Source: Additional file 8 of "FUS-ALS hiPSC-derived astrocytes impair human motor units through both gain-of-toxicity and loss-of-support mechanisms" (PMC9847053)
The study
The authors grow human iPSC-derived motor neurons and astrocytes in one compartment of a microfluidic device and myotubes from healthy human primary myoblasts in the other. Motor neuron neurites can reach the myotubes through 150 µm microgrooves. Cells carrying an ALS mutation in FUS (P525L) are compared or mixed with gene-corrected isogenic controls (P525P).

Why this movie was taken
It is one of a set of live recordings testing neuromuscular junction function in different cell combinations. Here the motor neurons are control (P525P) and the astrocytes mutant (P525L), at day 28, one week after the astrocytes were added. The myotube compartment was loaded with the calcium dye Fluo-4 (green, brighter when calcium rises) and filmed by confocal microscope with a 10X objective. The motor neuron/astrocyte compartment was stimulated with 50 mM potassium chloride. Single panel, 28 frames; frame interval, scale and the frame at which stimulation occurs are not given.

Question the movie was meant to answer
Does calcium in the myotubes change when the motor neuron/astrocyte compartment is stimulated, and if so, in which myotubes and when?

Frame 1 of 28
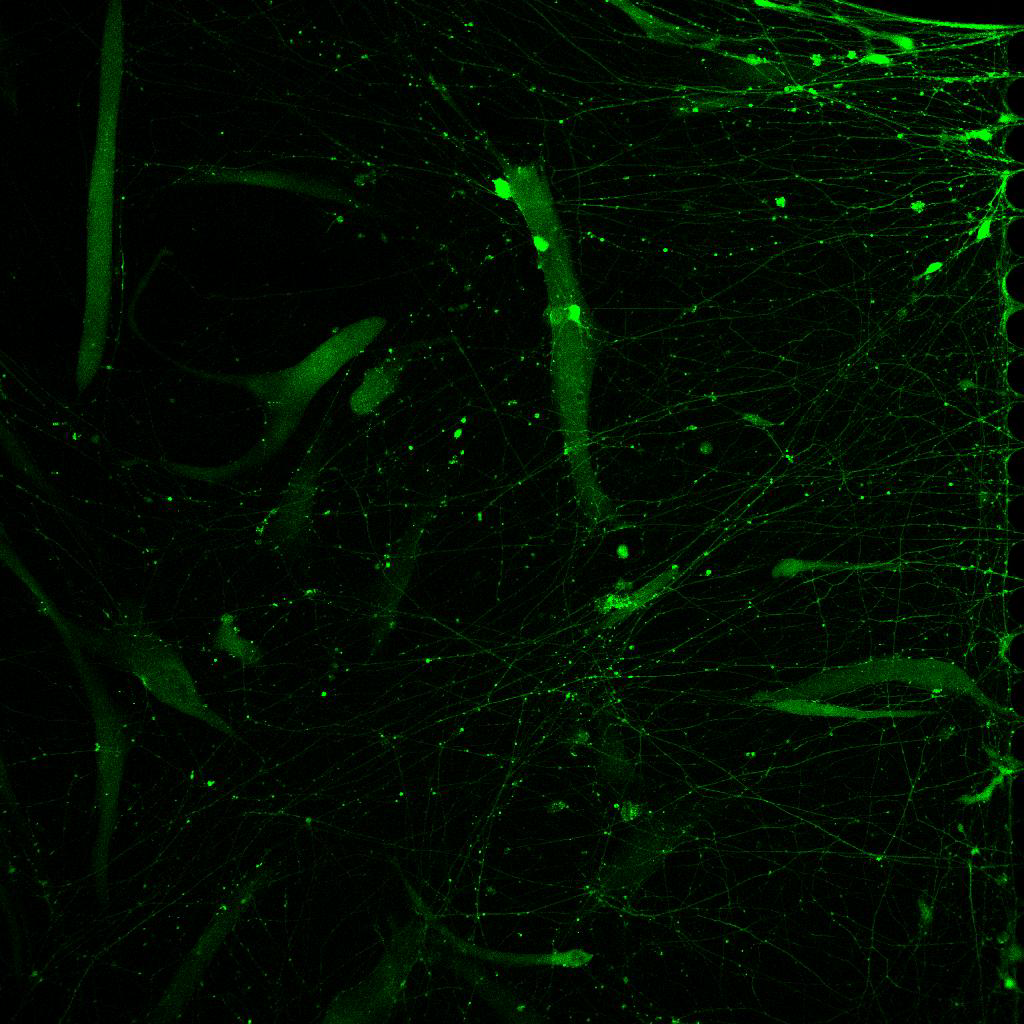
Motor neurons with the corrected FUS gene share their compartment with FUS-mutant astrocytes, and their neurites are the expected link to healthy human myotubes here. At a working neuromuscular junction, depolarisation opens presynaptic calcium channels and the neuron releases acetylcholine. Receptors on the myotube then depolarise its membrane, and voltage sensors coupled to ryanodine receptors release calcium from the sarcoplasmic reticulum. Potassium chloride on the neuronal side should start that chain, so a Fluo-4 rise in myotubes would report transmission, provided potassium does not leak through the grooves and depolarise them directly.

For now most myotubes look quiescent, with dim Fluo-4 and no obvious wave. The slender myotube level with the upper end of the long central one is uneven: its middle is clearly brighter than either end, which could be local calcium or simply a thicker region. One frame cannot decide, nor can it prove rest elsewhere, because Fluo-4 is not ratiometric and brightness also follows dye loading. Thin beaded processes, probably motor axons that took up dye, fan out from the groove side and cross many myotubes, including the long central one and the curved pair near the grooves. Contact is plausible, but this dye does not identify synapses. The small, very bright bodies are probably mononucleate or unhealthy cells and debris, not responding myotubes.

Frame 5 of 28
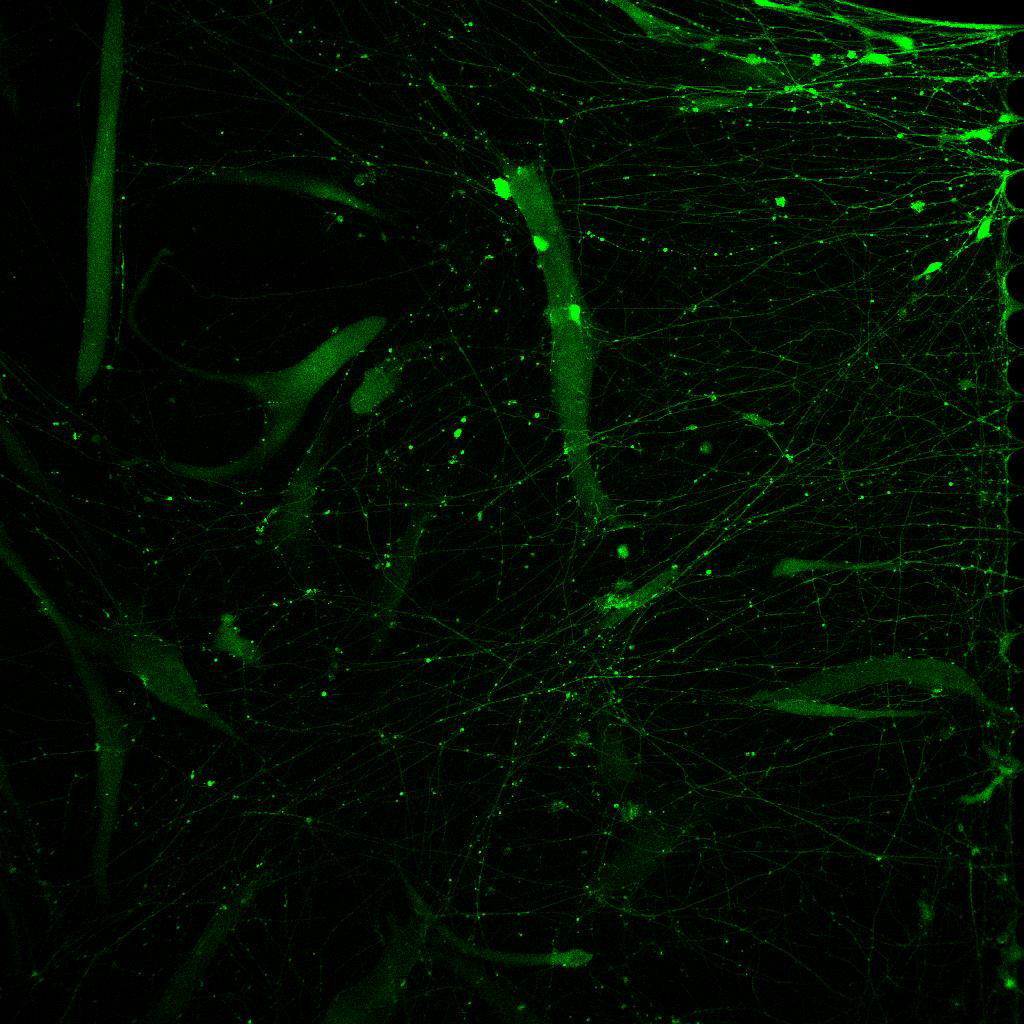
One slender myotube, level with the upper end of the long central one, is already changing its calcium. Fluo-4 in its middle segment falls steadily from frame 1 to about 60% of its starting level by frame 5, as expected if SERCA pumps are clearing a rise that began before the recording. Its end facing the central myotube then lights up at frame 4 and is about twice as bright by frame 5. The cell's edges and the neurites crossing it keep their places, and opposite changes in two parts of one cell are hard to get from focus. A local release from the sarcoplasmic reticulum is therefore the best reading, although a small twitch could add to it.

The small irregular cell further from the grooves also flashes at frame 4, about 25% brighter over its whole body, and is back near baseline at frame 5. The large myotubes do not join in: the long central one, the branched one and the curved pair carry no wave, and the dimming of the curved pair at frame 5 is shared by the neurites around it, so it is a slight focal tilt. With no stimulus mark, acetylcholine release and spontaneous release both remain possible.

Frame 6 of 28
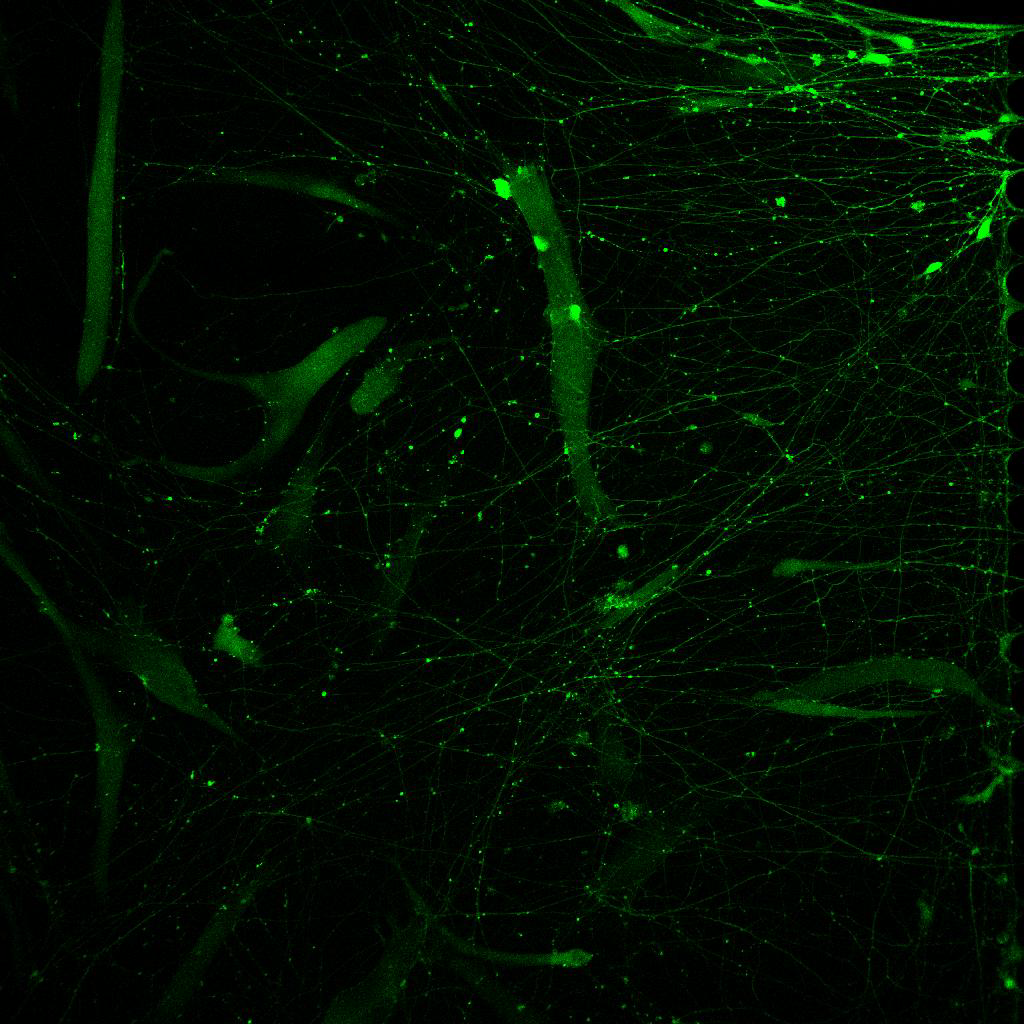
The slender myotube keeps calcium high at its end facing the central myotube, and the rise starts to extend along the cell. That end stays at about twice its earlier Fluo-4 level, while the middle segment, which had been fading, turns upward again. Release that recruits neighbouring sarcoplasmic reticulum would produce this, as would a second release site firing a little later.

The small irregular cell further from the grooves flashes again, nearly 40% brighter than at frame 5 over its whole body without changing outline. A second brief rise in the same cell fits a calcium transient better than a focal shift, because its nearest neurites do not brighten with it. It may be a small myotube or a mononucleate cell, which the dye cannot tell. The long central, branched and curved myotubes show no rise or wave; they dim slightly together with neurites on the groove side, a focal change. If the neurons have been depolarised by now, the large myotubes have not responded detectably.

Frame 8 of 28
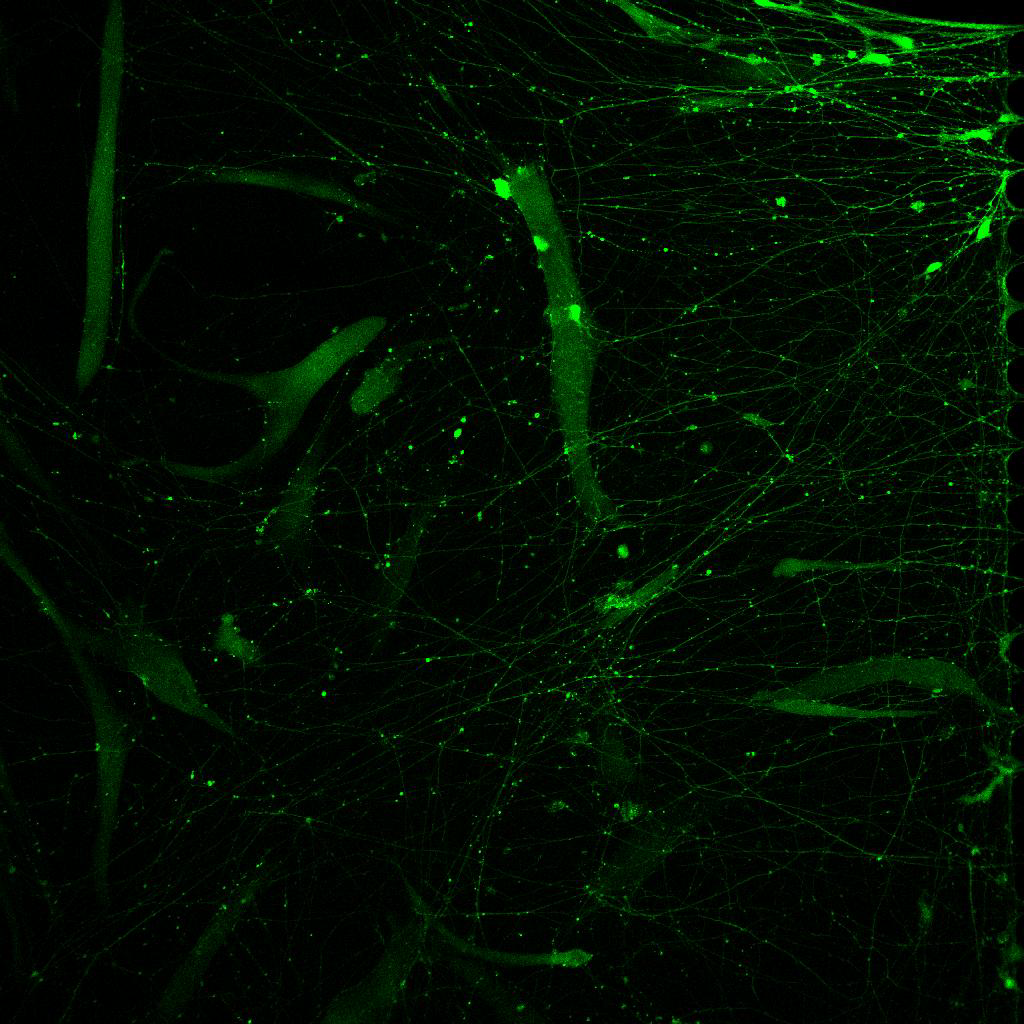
Raised calcium moves along the slender myotube, away from the central myotube and the grooves. The end that lit up first loses nearly a third of its Fluo-4 signal between frames 6 and 8, while the middle segment brightens by about half and becomes the brightest part of the cell at frame 8. Both segments are bright together at frame 7. This order fits a slow or saltatory calcium wave, in which released calcium triggers ryanodine receptors further along, although two sites firing in turn would look similar because the stretch between them rises only weakly. A sideways slip or focal change would not dim one part and brighten another while the crossing neurites stay put.

The irregular cell drops back toward baseline over frames 7 and 8, so its rise was brief. The long central myotube, the branched one and the curved pair show no local rise or wave. Calcium release is therefore confined to single small cells. Whether the neurons drive it remains unknown, and the silence of the large myotubes cannot yet be read as failed transmission or as an effect of the mutant astrocytes.

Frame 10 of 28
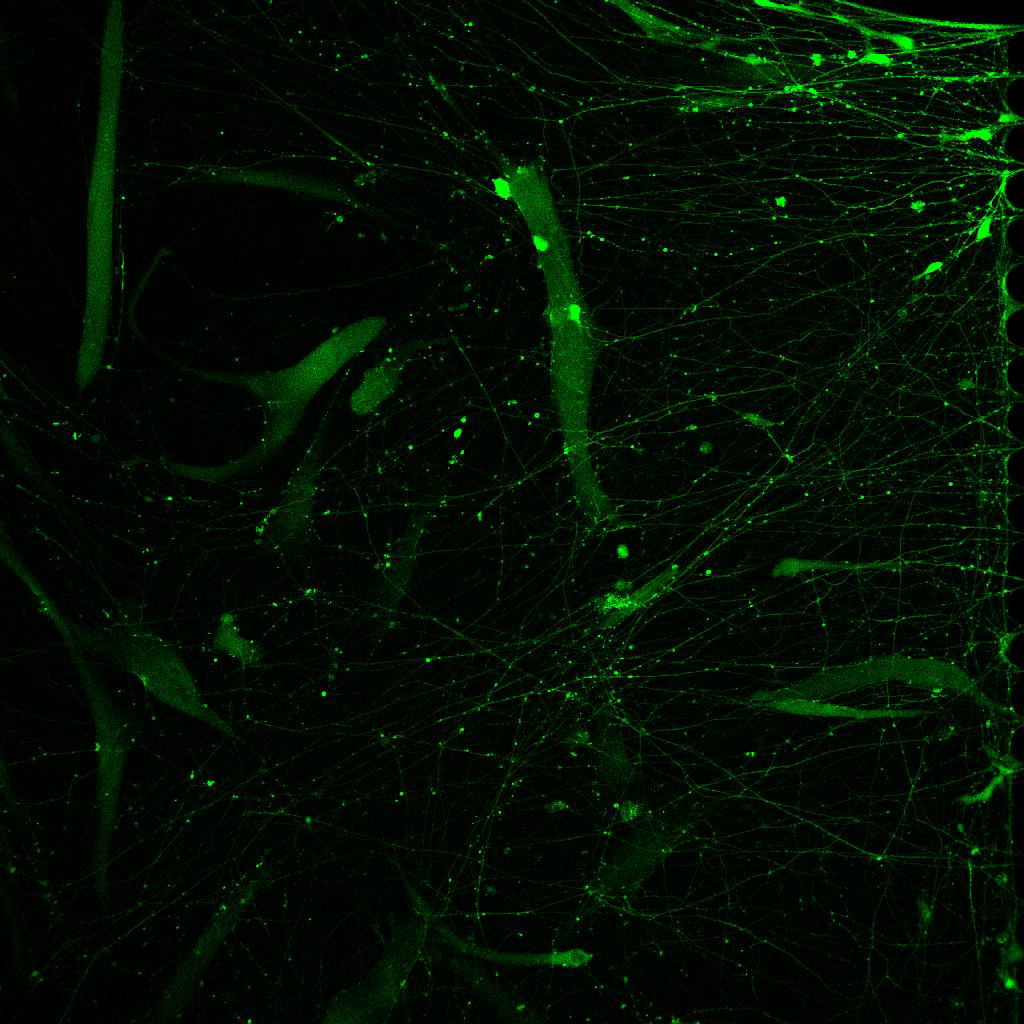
The slender myotube is now recovering. Fluo-4 falls in both segments, by about a fifth in the middle and a quarter or more at the end facing the central myotube, which is back close to its level before frame 4. Pumping by SERCA would clear calcium in this gradual way, over several frames, after a faster onset. The wave does not return and does not pass to a neighbouring myotube, so the release stayed within one cell.

The irregular cell gives another, smaller flash at frame 9, about 13% above frames 8 and 10. Repeated short rises in one cell suggest its own oscillating release rather than a shared signal. The curved pair beside the grooves brightens gently, but so do the neurites and haze around it, so a slow focal drift explains this. That pair lies closest to the neuronal side and leaking potassium would probably reach it early; with no rise of its own, there is no sign of leakage. The long central and branched myotubes also show no response, and the timing of stimulation is still unknown.

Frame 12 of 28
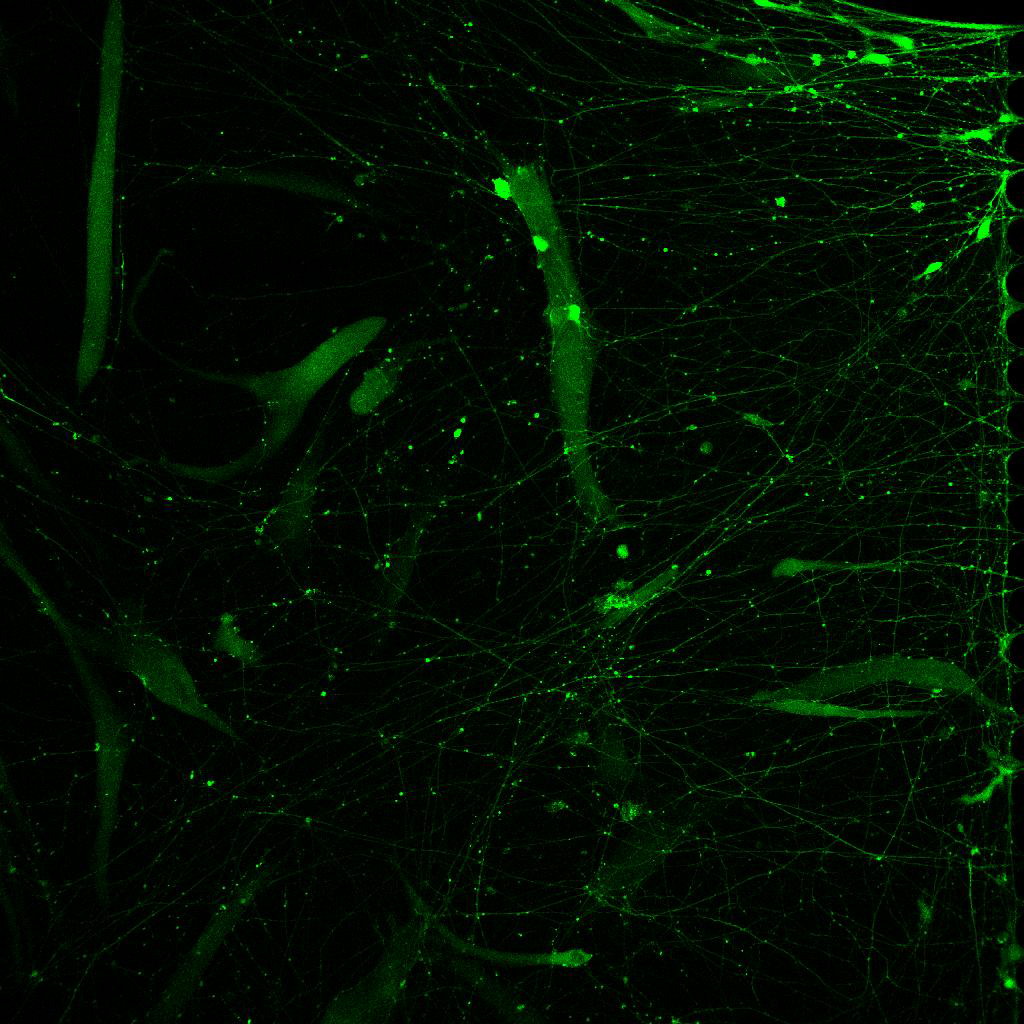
One neurite on the far side from the grooves, at the edge of the field near the end of the straight myotube, becomes suddenly active. Its Fluo-4 signal nearly doubles at frame 11 along a long stretch and rises slightly further at frame 12, while the parallel neurites beside it do not change. A sudden rise in a single process that keeps its place fits calcium entry, as expected when an axon fires or is depolarised, better than a focal shift, which would also have changed its neighbours. Its identity as a motor axon is probable but not shown by this dye, and because only one process does this, it does not look like depolarisation of the whole axon population by potassium chloride.

The slender myotube continues to lose calcium along its middle, completing its recovery, and the irregular cell stays at baseline. No myotube touching the active neurite responds with it. The long central, branched and curved myotubes carry no wave, and the slight further brightening of the curved pair is again shared with the tissue around it. Transmission is therefore not shown.

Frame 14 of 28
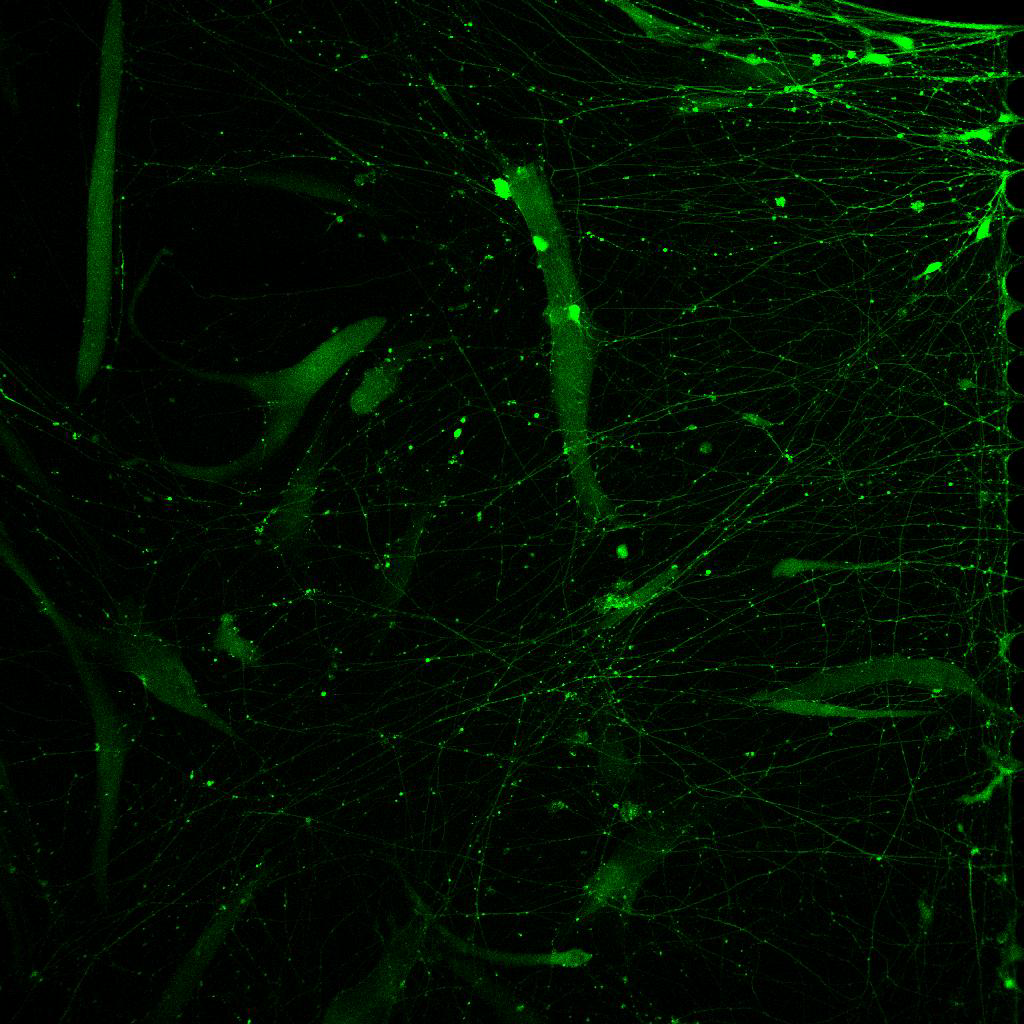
A second myotube now releases calcium. Fluo-4 rises in the broad, faint myotube beyond the lower end of the long central one: a small rise at frame 13 begins at its tip away from the grooves, where beaded neurites gather, and at frame 14 that end is about 60% brighter than at frame 12 while the middle of the cell stays unchanged. The signal fills the cytoplasm and the neighbouring neurites hold their brightness, so release from the sarcoplasmic reticulum fits well, although a local contraction could contribute.

Acetylcholine input at the end where neurites gather is a plausible trigger. Spontaneous release is the alternative: it is reported in human stem-cell-derived myotubes grown without neurons (PMC13759529), and no stimulus is marked here. The axon-like process at the far edge stays bright, but it lies well away from this myotube. The slender myotube that was active earlier is at rest, and the central, branched and curved myotubes show no rise. Two myotubes have thus fired at different times and places, which argues against a front of leaked potassium and against one synchronous volley reaching all of them.

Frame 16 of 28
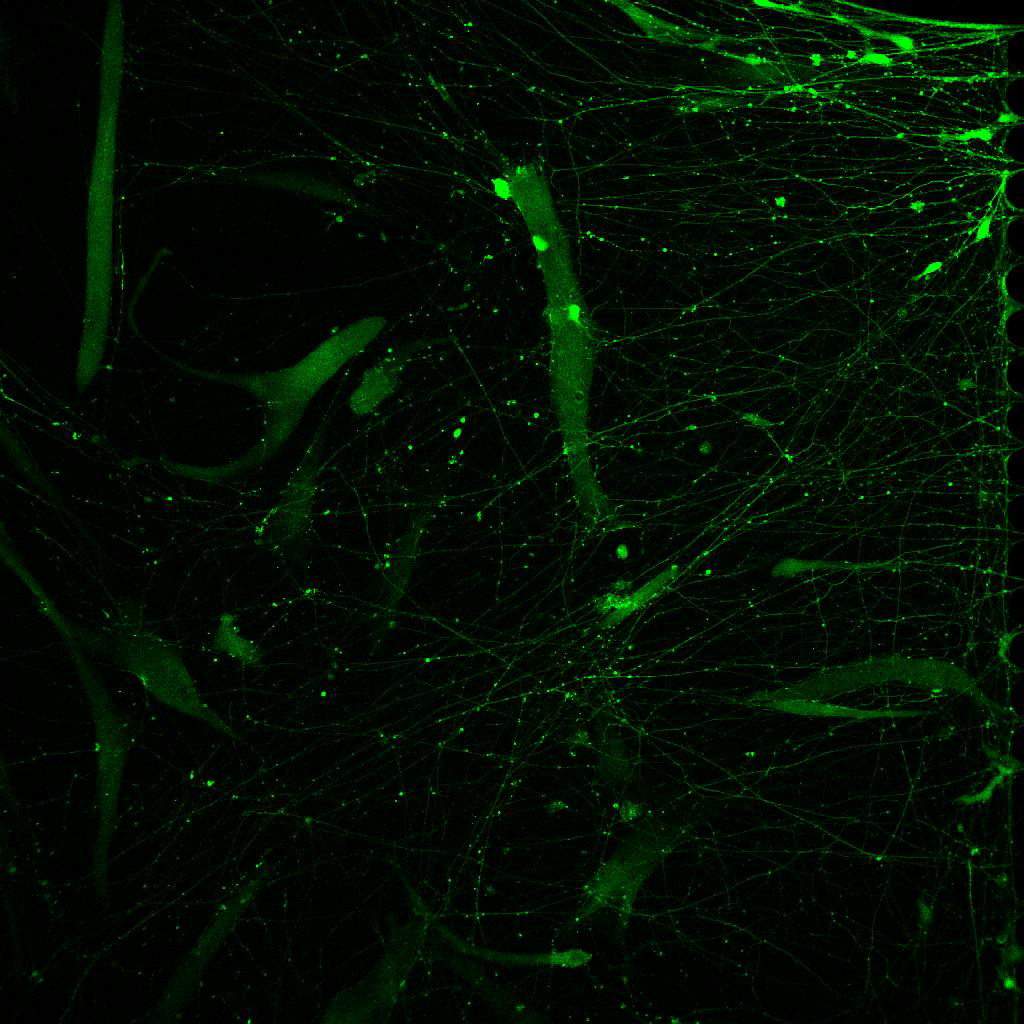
The broad myotube's calcium rise spreads and then begins to decay. Its far end is still at its peak at frame 15, about 60% above frame 12, but the signal now fills more of that end and reaches into a short prong beside it, which keeps brightening at frame 16 while the far end starts to dim. The middle of the cell, nearer the grooves, does not rise. Release that spreads a short way and fades as SERCA pumps return calcium to the sarcoplasmic reticulum would look like this; the prong's clearer outline also allows a small contraction.

At frame 16 the short spindle-shaped cell just below the central myotube's end flashes along its whole length, nearly 20% above frame 15. Neurites converge on it and their brightness does not change with it, so this is more likely a brief calcium transient in a small myotube than a focal change. It could be a response to acetylcholine or spontaneous. The bright axon-like process at the far edge begins to fade. The curved pair, central and branched myotubes show no rise, so the activity remains confined to single small or faint cells, each at its own time.

